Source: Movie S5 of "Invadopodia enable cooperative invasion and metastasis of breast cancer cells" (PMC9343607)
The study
The authors mix two related mouse breast cancer lines, 4T1 (known to metastasise in mice) and 67NR (known not to), in 3D spheroids and follow where each line goes inside the spheroid and in the surrounding matrix.

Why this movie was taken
It is the drug-treated member of a set of time-lapses. The spheroid (about 1 4T1 to 50 67NR cells) sits in collagen I and was treated from day 0 with GM6001, which blocks matrix metalloproteinases (MMPs); other movies show the DMSO control. Only 4T1-mScarlet fluorescence is shown, in grey; the 67NR-GFP cells are present but hidden. Both panels show the same spheroid with different tracks overlaid: left, cells starting within 30 µm of the spheroid-collagen border ("Edge tracks"); right, cells starting deeper ("Core tracks"). Magenta circles appear to mark tracked cells and coloured lines their paths. Confocal; clock in hh:mm, 00:00 to 44:00, starting about 10 h after embedding.

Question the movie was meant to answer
With MMPs blocked, how do 4T1 cells that start at the edge or in the core move over time?

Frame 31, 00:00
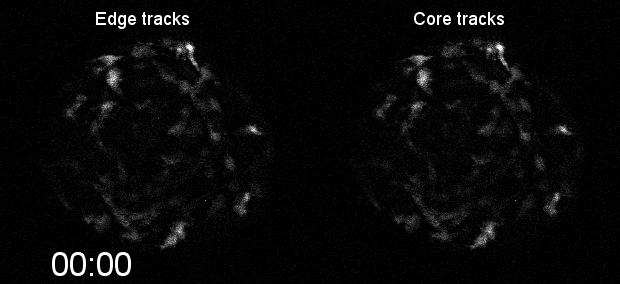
The spheroid is a packed ball of mouse mammary carcinoma cells in which a few metastatic 4T1 cells, seeded at about 1 to 50, sit among non-metastatic 67NR neighbours. Only the 4T1 cells are visible, so the dark interior is mostly unlabelled tissue, not empty space. Carcinoma cells move inside such a mass by protrusion, actomyosin contraction and changing grip on their neighbours, which need not involve cutting matrix. Leaving it is different: dense collagen I often has pores too small for the nucleus, and in other work cells widen them with MMPs, notably membrane-bound MT1-MMP. GM6001 blocks that cutting, so the experiment can separate movement within the spheroid from invasion out of it.

About 10 h after embedding, the 4T1 cells are dispersed singly and in small groups, with the brightest near the periphery and fainter ones deeper. Light loss in the tissue probably dims the core, so brightness alone does not prove enrichment at the edge. Several cells are elongated, and one near the border has a thin process lying inside the roughly round outline, suggesting they are already polarised and perhaps motile. No 4T1 strand clearly extends into the collagen. No tracks have accumulated, so direction and speed are still unknown.

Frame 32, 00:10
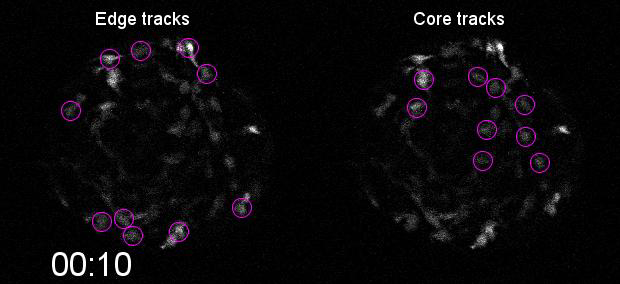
The 4T1 cells have not visibly relocated in these ten minutes. In other work, carcinoma cells in crowded 3D tissue move at roughly a few tenths of a micrometre per minute or less, so only a few micrometres, well under a cell length, would be expected. The stillness therefore says nothing yet about whether GM6001 slows them. The border cell keeps its thin process along the inside of the rim, and another stays drawn out along the border. These shapes have at least outlasted the interval, but cannot show whether the cells are migrating or merely squeezed between 67NR neighbours.

The two starting populations are now marked: about ten edge cells and nine core cells. "Core" here means more than 30 µm from collagen, so it includes cells just beneath the rim as well as deeper ones. Some visible 4T1 cells are unmarked, so the tracks sample the population. No 4T1 cell has clearly entered the collagen.

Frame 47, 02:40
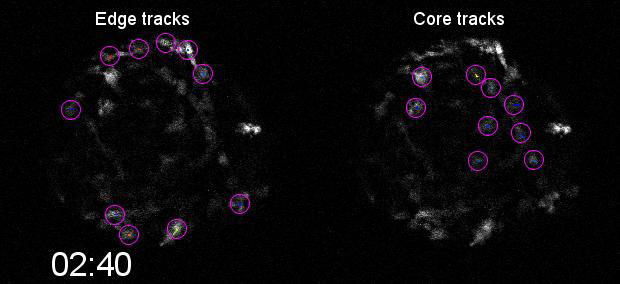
With MMPs blocked, the 4T1 cells are still mechanically active, but over two and a half hours they mostly change shape in place rather than travel. On the rim, one 4T1 cell reaches a thin process along the border toward its neighbour by 01:00, draws it in by 01:50, and shows a process there again at 02:40. This probing is probably actin-driven and needs no matrix cutting. The bright untracked cell on the flank becomes longer and lobed, without clearly entering collagen.

Tracks remain short. The largest core displacement, roughly a cell length or less, is inward on that same flank. Several neighbours shift the same way by smaller amounts, so tissue compaction or slight sample drift could contribute as well as crawling. One edge cell near the base moves sideways beside the rim.

Edge membership is changing: one track ends and another begins, probably from signal crossing the detection limit or focal plane, so neither should be read as death or arrival. It is too early to separate edge from core behaviour.

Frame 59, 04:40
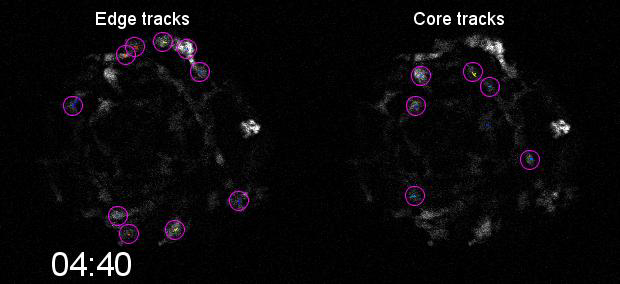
With MMPs blocked, the 4T1 cells are still remodelling their shape while staying largely in place. The clearest change is in the bright untracked cell on the flank. It keeps its length but widens by about half between 03:00 and 04:30, turning from a two-lobed rod into a broader, knobbly body at the same site while its signal keeps rising. Rounding up would do this, as cortical actomyosin pulls the cell into a thicker form. So would more of the cell entering the optical section, which fits the growing area and signal. Mitotic rounding or early death could look similar, and no division or fragmentation is visible.

At the rim, the bright cell retains its inward-pointing tail, while the signal along the border beside it becomes broader and less thread-like. Tracked cells at both depths move by much less than a cell length, some of it probably shared drift.

Four core tracks end and one begins, but faint 4T1 signal persists near the lost positions, so this reflects detection more than cell loss. No 4T1 cell clearly enters the collagen. Without the control, this cannot be credited to GM6001.

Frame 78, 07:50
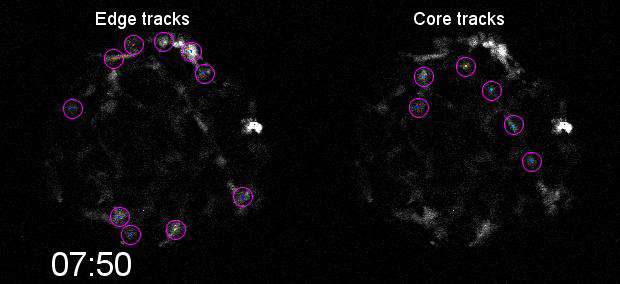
With MMPs blocked, 4T1 cells keep reshaping along the spheroid's curvature more than they travel. On the upper rim one signal is drawn into a straight streak lying along the border from about 05:40, consistent with a cell stretched tangentially between neighbours or against the collagen. A tracked edge cell there shifts sideways between 06:50 and 07:20, but the streak hardly moves, so the detected point may have slid along a stretched cell. Deeper on the opposite flank, a spindle-shaped 4T1 cell stands out from a faint strand running roughly parallel to the rim.

One core cell moves slightly outward, mostly before 05:40. Many others share a small shift, suggesting drift.

The bright flank cell has stayed compact for three hours without dividing, making ordinary mitotic rounding less likely. Two lost tracks, one edge and one core, restart nearly where they ended, supporting detection gaps over cell loss. No 4T1 cell clearly enters the collagen.

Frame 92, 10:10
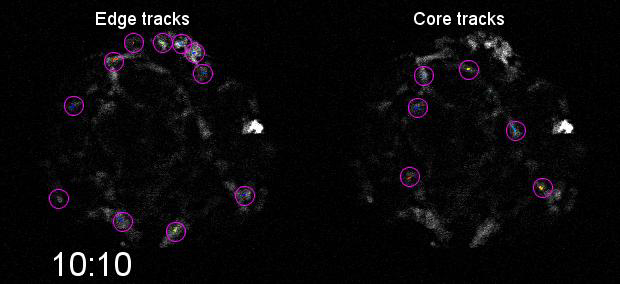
With MMPs blocked, 4T1 cells inside the spheroid still lengthen and shift along its curvature, and none clearly enters the collagen. Just beneath the upper rim, a tracked core cell is drawn into a short arc by about 08:40. Its centre moves slightly along and inward, then partly returns, so this is probably stretching more than travel.

On the opposite flank, the spindle-shaped core cell holds its place until about 09:00. It then creeps along its long axis, roughly parallel to the border, by less than a cell length. Most tracked neighbours shift less, so drift alone is an unlikely cause. It may be crawling between 67NR cells, which needs no collagen cutting, though being pushed by them remains possible.

A third detection appears by 08:40 within the bright rim cluster. No division is visible, so it probably marks a signal that was already there. Other tracks stop and start in dim tissue, as before. The bright flank cell stays compact.

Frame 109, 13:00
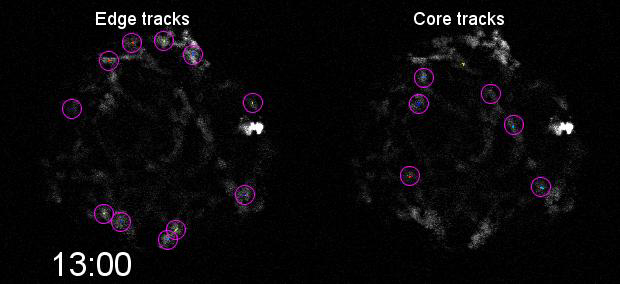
With MMPs blocked, 4T1 cells still stretch, contract and shift back and forth rather than travel far. The spindle-shaped core cell, which had crept along its long axis by 10:10, slides back by a similar small distance by 13:00. That weakens my earlier suggestion of directed crawling, and favours oscillation or pushing by 67NR neighbours.

Deeper in the same flank, faint 4T1 signal forms a clearer curved strand roughly parallel to the rim. It may be aligned cells or one drawn-out cell; cells changing depth could also make it emerge.

At the base, the tracked spot jumps outward along an elongated streak by 11:10, then becomes two detections by 12:00. The streak barely changes, so this probably marks two cells or two ends of one cell, not division or migration.

The bright flank cell lengthens and becomes two-lobed again from about 12:00, showing renewed shape change, though early division cannot be excluded. No 4T1 cell clearly enters the collagen.

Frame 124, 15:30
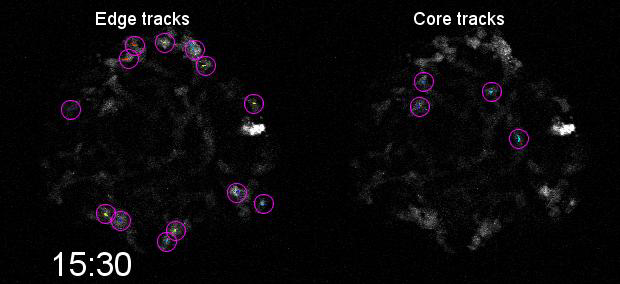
With MMPs blocked, 4T1 cells still slip along routes parallel to the spheroid border, and none clearly enters the collagen. The spindle-shaped core cell shifts along its axis again, mostly by 13:50, and then holds. This is more than half a cell length and has not reversed, which partly revives the case for crawling, although the tracked centre could be following redistribution within a stretched cell.

On the upper rim, the edge track on the streak moves roughly a cell length toward its neighbour, mainly between 13:20 and 14:40, and the streak shortens. One end was probably drawn in, by contraction or sideways migration.

On the lower flank, diffuse signal resolves into a brighter inner cell and a small outer spot by 14:40. This could be neighbours separating, a fragment or a depth change.

The bright flank cell's lobes merge again without separating, so its earlier elongation was probably not division. Base detections merge and split again without signal change, supporting tracking ambiguity.

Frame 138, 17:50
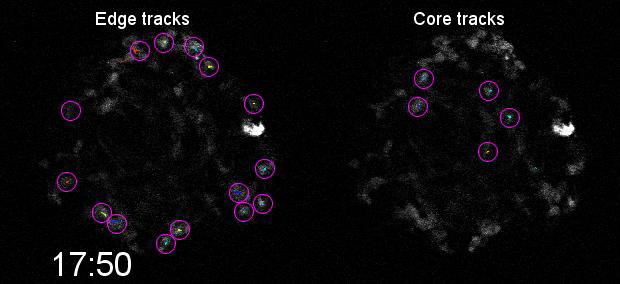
With MMPs blocked, 4T1 cells keep shifting along the inner face of the border while remaining in the spheroid. On the upper rim, one tracked edge cell moves less than a cell length toward its neighbour, mostly between 15:50 and 16:40, then stays near its new position. The adjoining detection drifts the other way and ends by 17:30; the two probably marked separate cells or opposite ends of one cell moving apart. Faint signal remains there, so this is not evidence of death.

The bright flank cell changes its outline in place without shortening: its length stays the same while its bright area grows slightly. A brighter part faces the collagen and a dimmer part lies on its inner side, so this may be one lobed cell or two 4T1 cells pressed together. No division is visible, and nothing here shows a cycle of contraction.

On the lower flank, the inner cell dims and spreads into two detections, through flattening, depth change or an emerging neighbour. The outer spot persists nearby and is slowly enlarging, making transient debris less likely.

Core tracks start and stop along an already visible deep strand, so they do not show cells arriving or travelling along it.

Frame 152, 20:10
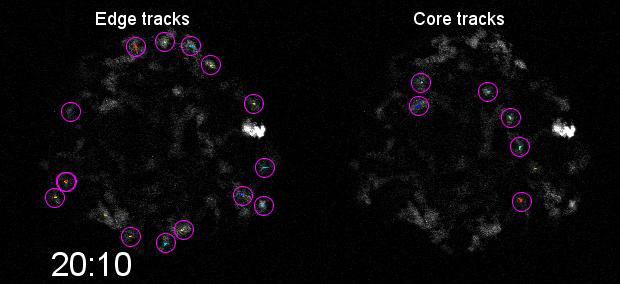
With MMPs blocked, the 4T1 cells mainly close up against neighbours and reshape, and none clearly enters the collagen. On the lower flank opposite the bright cell, two tracked edge cells draw slightly closer by 18:10 and then stay near each other. Both tracks end by 19:50, yet the unoverlaid panel keeps a continuous patch of signal there, so the cells probably pressed together or overlapped in depth rather than dying. Fusion cannot be inferred. On the flank below the bright cell, the paired detections also become one by 19:20, favouring a single spread cell or two abutting ones over a division.

On the upper rim, one edge cell moves slightly outward, back in and out again, which looks more like tugging than progress. On the rim's shoulder, signal that was drawn out gathers into a compact spot by 20:10, probably by contraction.

New core tracks along the deep strand start on signal already present, so they do not show inward migration.

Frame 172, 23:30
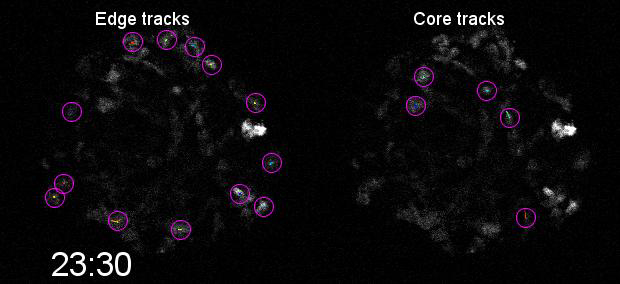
With MMPs blocked, at least one deep 4T1 cell now crawls toward the spheroid border. The core cell on the lower flank, below the bright cell, lengthens a thin process toward the rim from about 20:40, and its body follows, moving outward by roughly a cell length by 23:30. Nearby edge cells do not share the shift, so drift is unlikely. A leading process followed by the body is the order expected of a cell pulling itself between 67NR neighbours, which needs no collagen cutting, although pushing by those neighbours could add to it. By 23:30 it has probably crossed the 30 µm line that separates core from edge. On the opposite upper side, a core cell also shifts slightly outward by 21:20, then mostly holds.

The inner cell of the lower-flank pair, which had dimmed and spread, brightens into a compact spot from about 22:20, probably by contracting or returning toward the focal plane. Its outer neighbour keeps enlarging. The bright flank cell looks two-lobed again in place, still without dividing. A base edge track restarts on signal already present, so it shows no migration. No 4T1 cell clearly enters the collagen.

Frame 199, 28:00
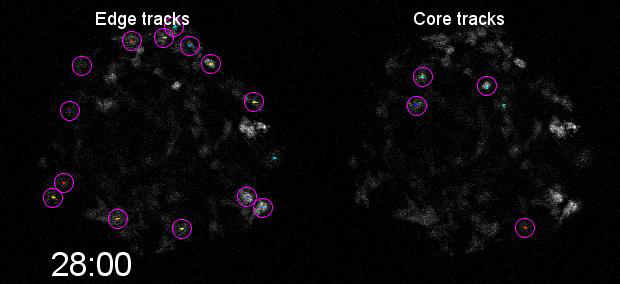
With MMPs blocked, core 4T1 cells still rearrange within the tissue, but their progress is intermittent. The lower-flank core cell draws in its process, gathers into a compact body and continues outward by roughly half a cell length until about 26:30, then nearly stops, perhaps at tighter packing. It now lies well inside the outer 30 µm that counts as edge, although its track keeps the core label of its starting place. Its line has also shortened, so the lines show only recent movement, and short ones should not be read as total displacement.

Along the deep strand on the opposite upper side, another core cell retraces its recent path and passes its earlier position, moving mostly along the spheroid's curvature. This fits shuttling between neighbours better than steady escape.

The inner lower-flank edge cell closes most of the gap to its outer neighbour by 26:30. The enlarging outer cell sends a thin process toward the base from about 25:00, along the border rather than into the collagen. The bright flank cell breaks into granules on its collagen side from 24:00 and has lost more than half of its brightest area by 28:00, which suggests early fragmentation more than blebbing or spreading.

A new upper-rim detection at 26:30 lies slightly outside its neighbours, perhaps a bulge, but the panel label covers that site, so entry into collagen cannot be judged.

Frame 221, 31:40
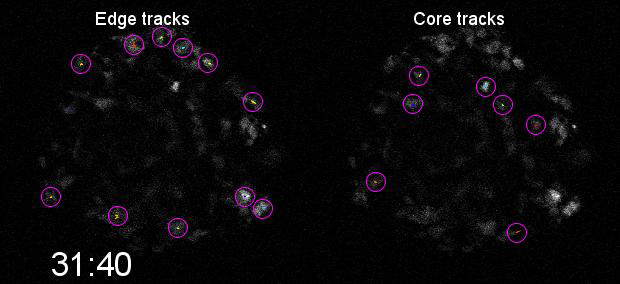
With MMPs blocked, core 4T1 movement stays inside the spheroid and now turns along its curvature. The lower-flank core cell, which had stalled, stretches out along the border by about 29:50 and its body shifts by about half a cell length toward the base. Its distance from the border hardly changes and its neighbours barely move, so it is probably crawling beneath the rim, turning where it met the edge rather than leaving.

The bright flank cell goes on losing signal throughout the interval, and its brightest part is almost gone by 31:00. A dimmer, narrow body remains on the inner side of its former position, with granules and one compact spot toward the collagen. This makes fragmentation, probably death, more likely than another shape change, although depth change could contribute; the inner body may be a neighbour that its glare had hidden. The spot's position does not establish invasion.

The suspected upper-rim bulge is not detected again after 28:00, weakening that reading. On the opposite flank, an edge track ends and a core track starts at almost the same site by 30:30, so this is probably one cell near the 30 µm boundary, reclassified rather than arriving from the core.

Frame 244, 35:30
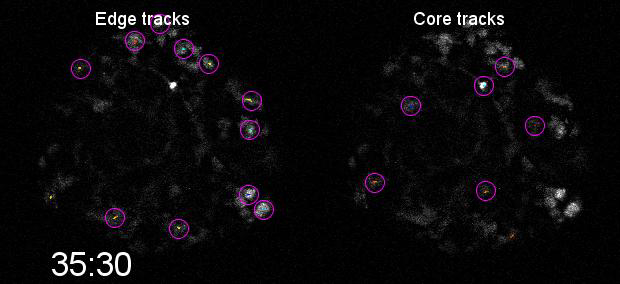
With MMPs blocked, 4T1 cells in the spheroid's upper half contract and reshape without travelling far. The small, bright core cell becomes brighter, most clearly from 34:50, while shifting very little. A faint thin process runs from it toward the upper rim. It is probably rounding while staying anchored; mitotic rounding, early death or a depth change remain possible.

Where the flank cell broke up, a body broadens by 35:30 and is tracked as an edge cell from 33:40, but the lost brightness does not return. It lies on the inner side of the former bright cell, so it is more likely a dimmer neighbour or a remnant than a recovery, and fragmentation of the bright cell still stands. The collagen-side spot fades, and a dim round body shows at its site by about 35:00.

On the upper rim, an outer detection reappears from 33:00, about half a cell length beyond its neighbour. It lies beneath the panel label, so a local bulge is possible but invasion cannot be judged. The lower-flank core cell creeps slightly farther toward the base before its track ends. New core tracks begin on existing or very dim signal, so they show no inward migration.

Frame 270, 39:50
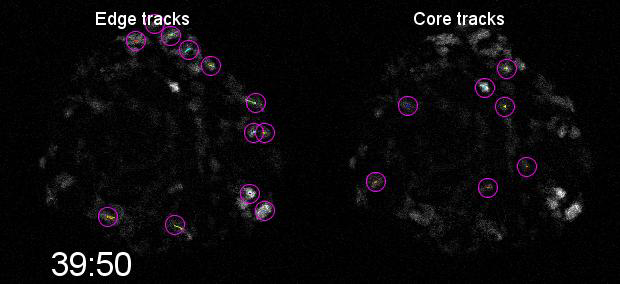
With MMPs blocked, the 4T1 cells keep cycling through shape changes with little net travel, and none clearly enters the collagen. The small core cell stays compact to about 38:20, its faint process toward the upper rim still detectable, then broadens in place by 39:50. That relaxation fits reversible contraction better than mitotic rounding or early death.

Where the bright flank cell broke up, two dim bodies now lie side by side, the outer nearer the collagen, detected separately from about 37:10 and still apart at 39:50. The outer one brightens at the site of the fading spot rather than pinching off from the inner one, so neighbours coming into view are likelier than a division, though neither is proven.

On the upper rim, a newly detected edge cell moves outward by 37:00, partly back by 38:20, then out again, more like tugging than escape. At the base, an edge cell shifts about half a cell length along the border. New core detections again start on the existing deep strand, so they do not show migration.

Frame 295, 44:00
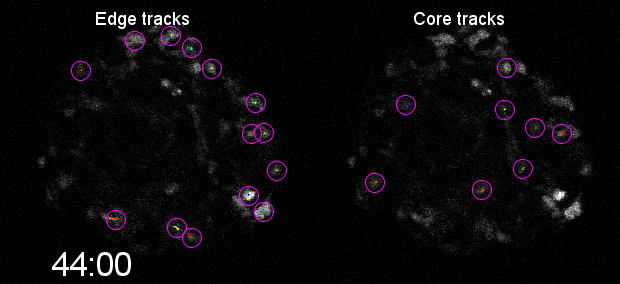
With MMPs blocked, the 4T1 cells end the movie still reshaping inside the spheroid, and none has clearly entered the collagen. The small, bright core cell loses its track after 40:20, lengthens along the axis of its old process by 41:10, and by 41:40 forms two bodies, joined by a thinning strand until about 42:40. Their combined signal falls by about two-fifths from 41:00 to the end. A compact cell that elongates and separates could be dividing, but the pieces are unequal, ragged and fading, which fits fragmentation better. Without a nuclear marker this stays open, and simple reversible contraction no longer explains it.

The two flank bodies briefly share one detection at 42:00 but are distinct again at 42:40, which favours two cells without showing division. The inner body now carries both edge and core tracks, so its depth class is ambiguous. On the lower flank, the outer edge cell is now a large body drawn out along the border, with a thin process at one end that also follows the rim.

Base tracks jump between existing signals, while deep core cells shift only slightly. Over 44 hours, both populations mostly jostle and slide locally, with one core cell reaching the edge. That fits motility without invasion, but crediting GM6001 needs the DMSO control.

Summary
In this spheroid, sparse 4T1 cells sit among hidden 67NR cells. Carcinoma cells can move between neighbours by protrusion and contraction, whereas leaving through dense, small-pored collagen often needs MMP cutting, which GM6001 blocks (PMC6015082). At 00:00 the 4T1 cells were already dispersed through the rim and deeper tissue. By 07:50 rim cells were drawn out along the border, and between 07:50 and 15:30 a spindle-shaped core cell slid back and forth parallel to it. One flank cell broadened and brightened in place until about 19:00, broke into granules from 24:00 and had lost its brightness by 31:00, probably by fragmentation, leaving two dim bodies there. From about 20:40 to 26:30 a lower-flank core cell crawled outward by more than a cell length, process first, into the outer 30 µm, then turned along the curvature. A lower-flank edge cell grew from a small spot near 14:30 into a large body lying along the border. After 40:20 a small, bright core cell stretched and separated into two fading bodies. At 44:00 the 4T1 cells still outlined a roughly round mass, with no clear strand in collagen.

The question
Partly answered. With MMPs blocked, edge cells mostly jostle, reshape and slide along the rim. Core cells mostly shuttle locally; one crossed from core into the edge zone between 20:40 and 26:30, so this crossing does not need MMP activity. There was no wider exodus: about half of the 4T1 signal lay in an outer shell of roughly 30 µm at the start and at the end. No cell clearly enters the collagen by 44:00, although the panel label hides part of the upper rim, where outer detections appear at 26:30 and later. Tracks break in dim tissue, restart on existing signal and display only recent paths, so speeds cannot be judged reliably from the lines. In the DMSO movie of the set, 4T1 cells line the rim more strongly, with about 70% of their signal in a similar shell from the start, and they too form no lasting strand in the collagen by its end. With one spheroid each, neither the weaker rim enrichment nor the lack of invasion can be credited to GM6001.

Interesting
1. 4T1 cells often stretch and slide parallel to the border (07:50–15:30). The DMSO spheroid also has rim cells lying as flat arcs, so this does not depend on blocking MMPs. Circumferential tension or packing of 67NR cells may guide them. Fairly sure of the alignment, unsure of the cause. Image both lines with actin labelled, measure orientation, and inhibit myosin or cut the rim by laser.

2. The lower-flank core cell extends a process, follows it to the edge zone, stops and turns along the rim (20:40–31:40). The collagen boundary or tighter packing may redirect it. Sure of the sequence, unsure of the cause, and it is one cell. Track many core cells in 3D with actin and collagen imaged, and compare turning at the rim with and without GM6001.

3. The spheroid outline, traced from the 4T1 signal together with 67NR-GFP in the companion movie, gains about 15% in area over 44 hours, and the 67NR outline of the DMSO spheroid grows by a similar amount. The mass is probably growing or flattening and pushing its border without strand-like invasion. Fairly sure of the widening in this optical section, unsure of the cause. Measure volume in 3D, block proliferation, and track collagen displacement.

